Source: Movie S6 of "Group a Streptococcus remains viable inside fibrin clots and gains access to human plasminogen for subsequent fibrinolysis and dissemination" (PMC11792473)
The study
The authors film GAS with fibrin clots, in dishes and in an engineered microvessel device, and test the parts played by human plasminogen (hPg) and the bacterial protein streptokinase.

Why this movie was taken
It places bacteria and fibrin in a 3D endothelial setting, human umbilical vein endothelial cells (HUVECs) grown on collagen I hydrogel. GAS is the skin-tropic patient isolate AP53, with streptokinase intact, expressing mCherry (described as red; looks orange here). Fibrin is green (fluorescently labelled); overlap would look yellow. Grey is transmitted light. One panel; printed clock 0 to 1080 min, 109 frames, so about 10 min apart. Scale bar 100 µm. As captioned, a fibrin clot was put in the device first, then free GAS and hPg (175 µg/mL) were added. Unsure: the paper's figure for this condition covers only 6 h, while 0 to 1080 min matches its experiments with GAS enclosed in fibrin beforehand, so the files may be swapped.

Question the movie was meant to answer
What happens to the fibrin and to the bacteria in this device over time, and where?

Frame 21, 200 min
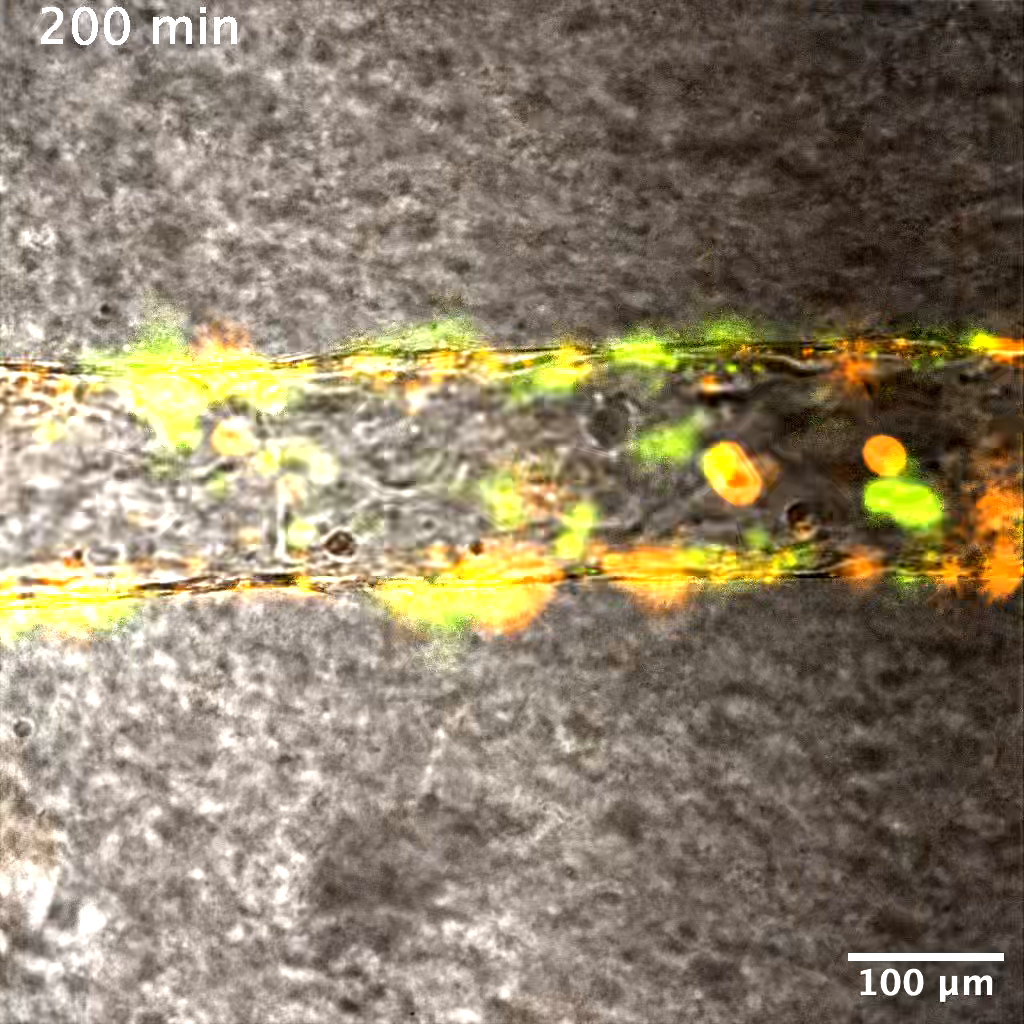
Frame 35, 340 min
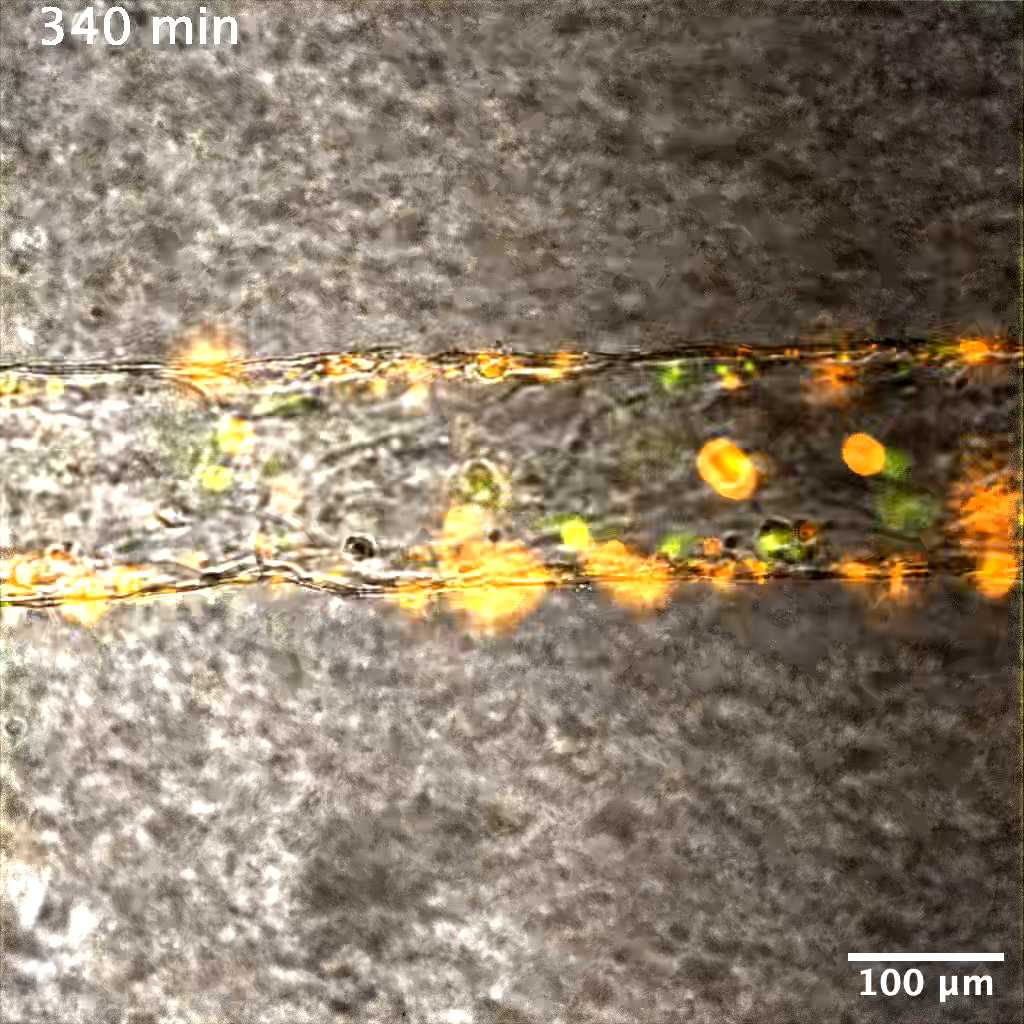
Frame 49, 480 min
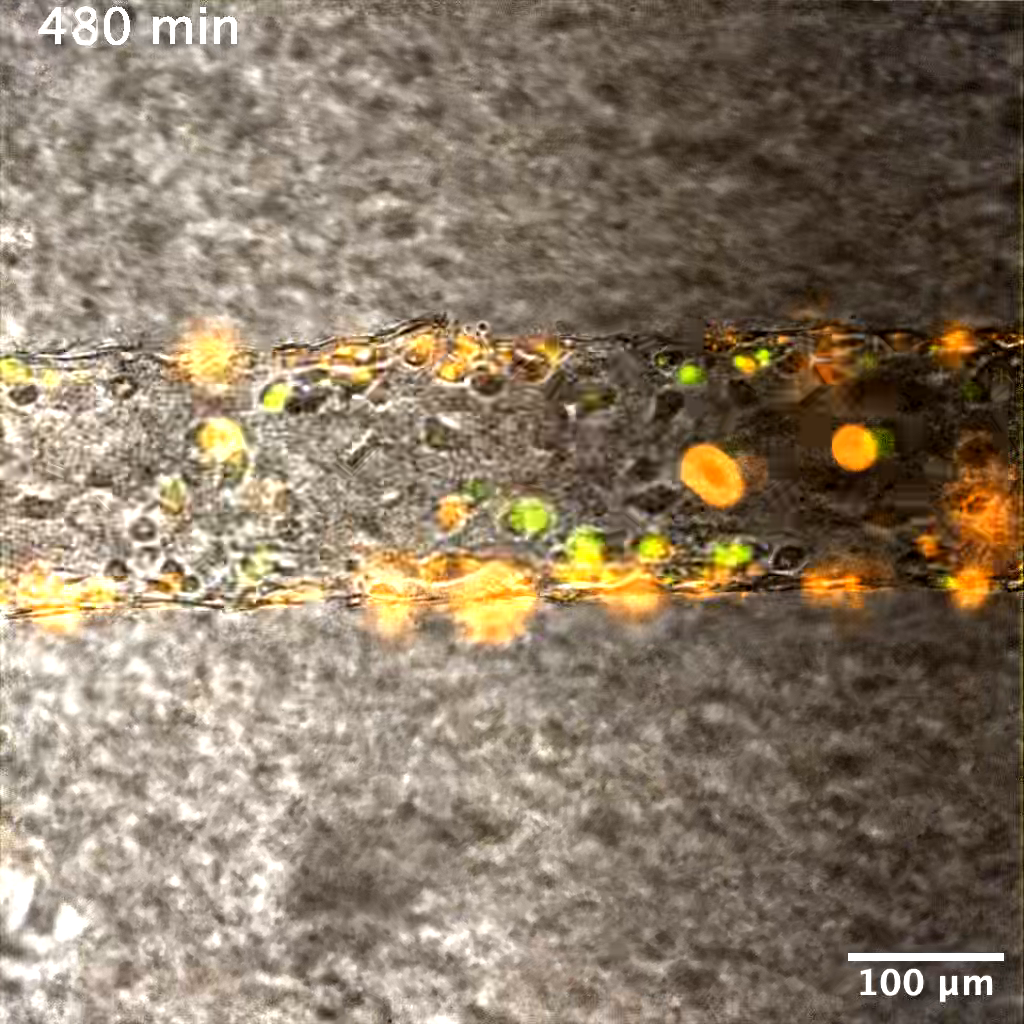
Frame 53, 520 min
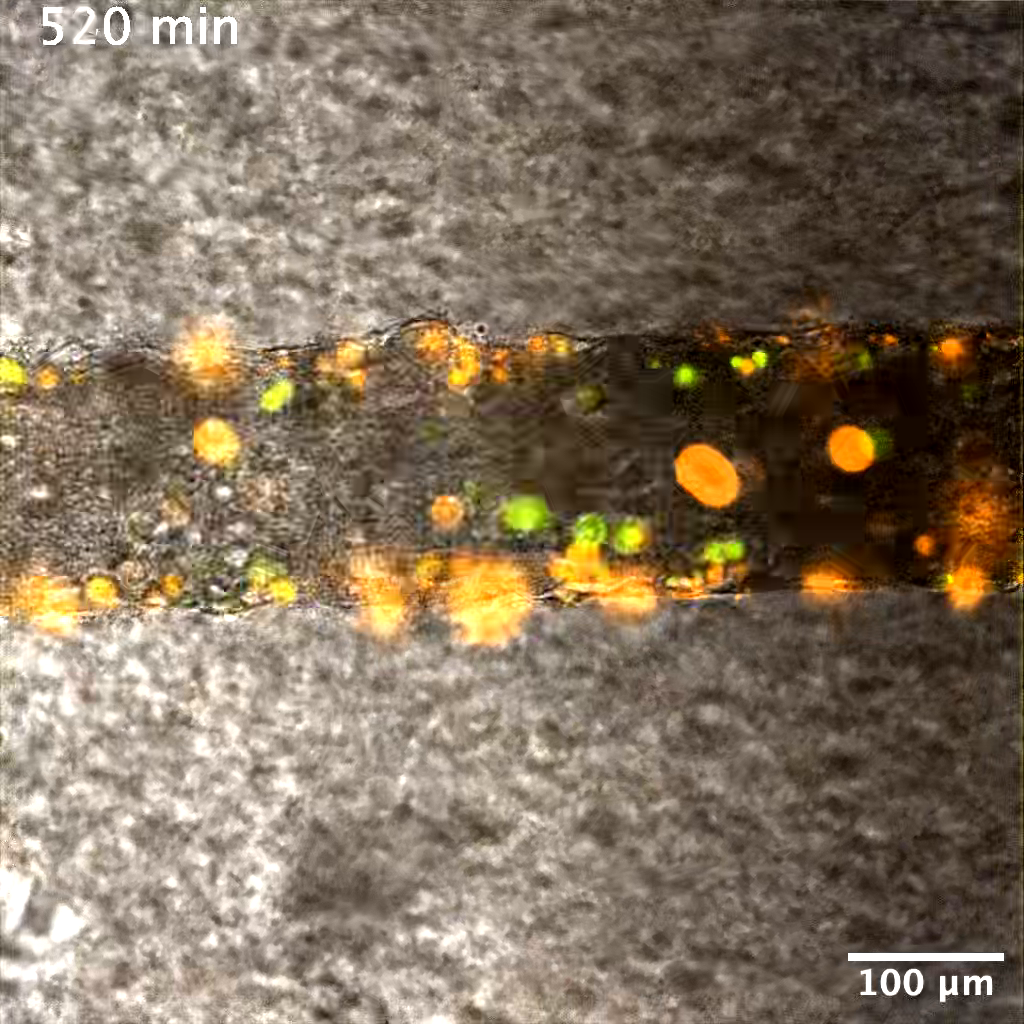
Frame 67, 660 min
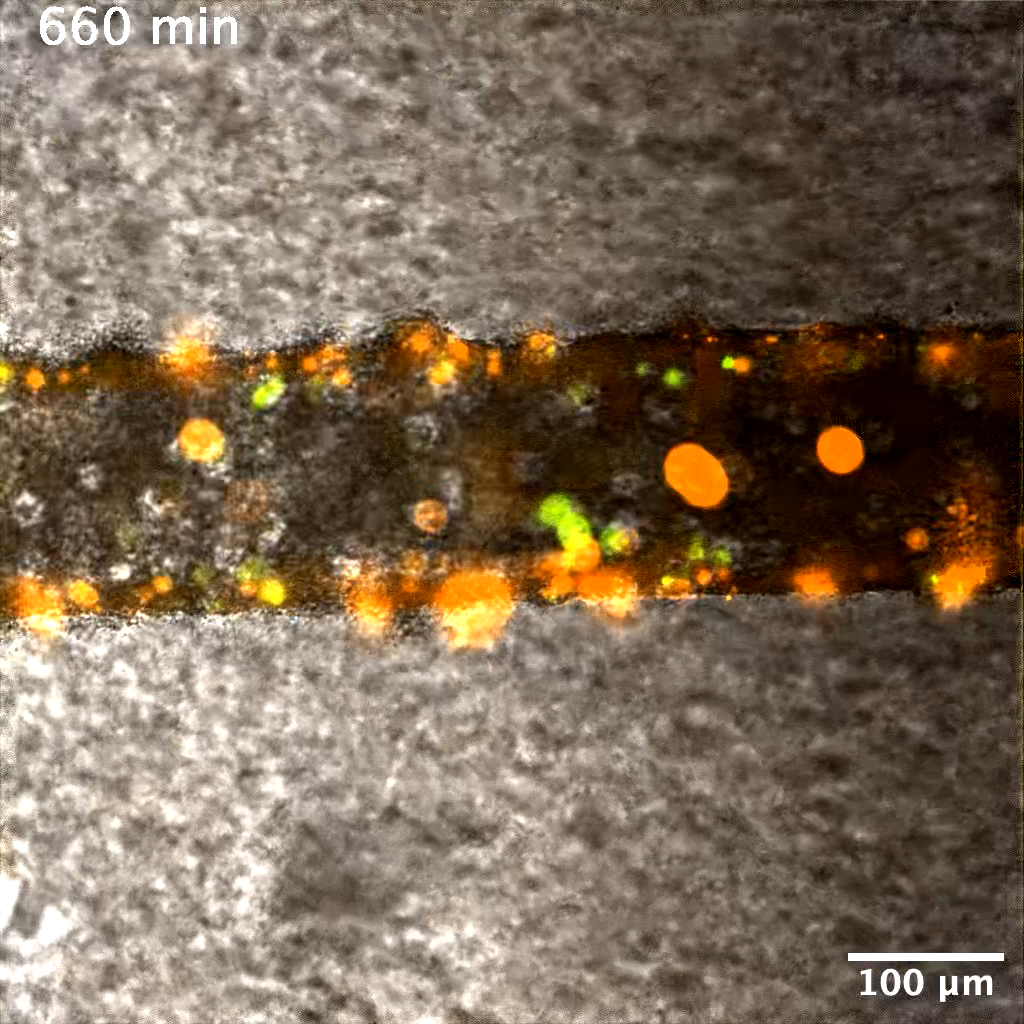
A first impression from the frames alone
Fibrin touching GAS is among the last to dissolve. Seen: the oval clot beside the round GAS cluster fades by about 340-370 min, but a thin fibrin cap pressed against the cluster stays in place until roughly 520-580 min. Other compact deposits touching GAS last to 1080 min. Known: skin-tropic GAS holds plasminogen and plasmin on its surface, so contact sites might be expected to clear first. Inference: fibrin at the contact may be protected, by dense packing, bacterial fibrinogen-binding proteins, local plasminogen depletion or slow access, while lysis is driven mainly by activator in the fluid. The large GAS-rich wall mass went early, so contact alone does not protect.

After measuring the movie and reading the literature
Clot remnants near bacteria: lasting, protection unproven
One patch of fibrin beside a bacterial cluster outlasted the neighbouring clot by nearly four hours, and late clot remnants in this film tend to lie beside bacteria, but much of that reflects where both sit in the vessel and another film shows remnants away from bacteria, so protection by contact is not shown.

First, what could not be shown. The claim that bacteria protect the fibrin they touch needs depth sections, raw channels, a plasmin readout and mutants; none is available. The one independent movie that could test the spatial pattern, S8, goes against it: 0 of 6 late remnants touch detected bacteria.

What is seen. One green patch at the edge of a round GAS cluster outlasts the neighbouring clot: half-loss is near 320 min for the clot and near 550 min for the patch. It is one-sided and green, so it is not leakage of the bacterial colour. It is wider (18-22 um) than the thin cap first described and moves round the cluster from lower right to upper right; its plateau and quick loss are measured, but compression limits the timing.

Does this hold beyond one patch? Of the truly green objects in this movie, 3 of 10 lie beside GAS at the start, 7 of 15 at 240 min, 10 of 10 at 430 min and 4 of 5 at the end. Against random positions the late shares are high. Both fibrin and GAS gather near the walls, however. Sliding each object along the vessel at the same height leaves a weak excess: 10 against 6.8 expected at 430 min (P 0.013), 6 against 4.0 at 740 min (P 0.07), 4 against 2.3 at the end (P 0.10). A stricter definition of GAS gives 5 of 10 at 430 min (P 0.40). The frames share objects, so they do not add up as separate tests. Survival by distance favours contact between 240 and 430 min and reverses between 430 and 610 min, and a deposit 34 um from GAS lasts to the end. GAS also grows, and may grow up to old fibrin.

I had favoured fibrin in or on rounded endothelial cells. By eye about 3 of 14 large green objects at 490 min overlap rimmed bodies. An automatic rim test was no better for late remnants than for early fibrin, missed the clearest example and gave no rim for the cap. That reading stays possible, not preferred.

The most likely account is general lysis by plasmin in the fluid, leaving compact pieces in crowded, slow-clearing places that GAS shares. A modest protective effect of contact remains open.

The paper shows this movie to 6 h in Fig 8, with leftover green not discussed; Fig 9 and the supplement describe bulk lysis. The nearest opened paper, PMC8230121, shows rapid clot loss with this strain type without a distance analysis in the passages read. No matching report was found, which for a weak, unreplicated association is a low-value lead.

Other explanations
1. GAS contact slows lysis (20%). For: cap outlasts clot, 1 of 1; graded survival from frame 25 to 44; 10/10 touching at frame 44. Against: weak after height matching (P 0.013, or 0.40 with the stricter GAS threshold); reversal from 44 to 62; a non-contact deposit lasting to 109; S8 0 of 6; several GAS-touching masses tracked from frame 25 are lost or merged by 26-39. GAS also grows, so it can grow into contact with older fibrin (cluster area 579 to 1804 px by frame 53).
2. Remnants are fluorescent fibrin in or on rounded HUVECs (20%). For, by eye: about 3 of the 14 largest green objects at frame 50 fill or overlap a rimmed round body (530,516; 643,543; part of 727,552), and about 2 of 5 in S8 frame 109. A grey body sits at the cap's position after frame 58. Against: my automatic rim test did not support it: 5/10, 4/11, 3/7, 3/7 and 0/2 scored objects exceed the null 90th percentile at frames 46, 50, 62, 75, 109, but early fibrin at frame 13 gives 4/11, and S8 frame 109 gives 1/3. The test also missed the clearest visible case (530,516 scored -0.24), so it is inconclusive. The cap itself scored -0.58 and shows no rim; the grey signal beside the cluster (2-2.5) is exceeded in another sector (3-4.3).
3. Projection: the cap lies at another depth or swung out from under the cluster (can co-occur). For: azimuth shift and overlap with the disc. One plane, untested.
4. Bleed-through or bleaching as the full cause (<5%): one-sided green; S7/S8 green persists past 790 min. Some orange wall patches are, however, miscalled green with the looser threshold, so only the strict counts are used.

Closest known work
Nearest opened: PMC8230121 (passages): same group, AP53 GAS plus hPg dissolves a labelled fibrin clot, mostly within about 20 min; same system, but no analysis of fibrin by distance to bacteria in the passages read. PMC11792473 (source, opened): bulk lysis only. PMC8263008 (opened, passages): a Streptococcus oralis phage lysin blocks plasmin(ogen) binding to fibrinogen and inhibits fibrinolysis; precedent for bacterial protection of fibrin, in another species with purified protein. Abstract only: PMC11917135 (fibrinogen-binding Mrp helps GAS recruit plasminogen), PMC5547096 (lysis as a front), PMC4831191 (fibrin lysis on endothelial cells). Left as new: only an unreplicated, weak spatial association in one movie.

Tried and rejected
My earlier preferred reading (cell-bound remnants) is demoted: the automatic rim test was inconclusive and failed its positive control. A first run of it returned nothing. Random-position null for GAS contact looked strong but ignores wall location; replaced by the height-matched null. File swap rejected. Bleed-through and bleaching rejected. Object tracks from frame 25 are unreliable because masses merge. S7 zero contacts not counted because GAS is not detected there. First unmixing ran out of memory, rerun in a check.

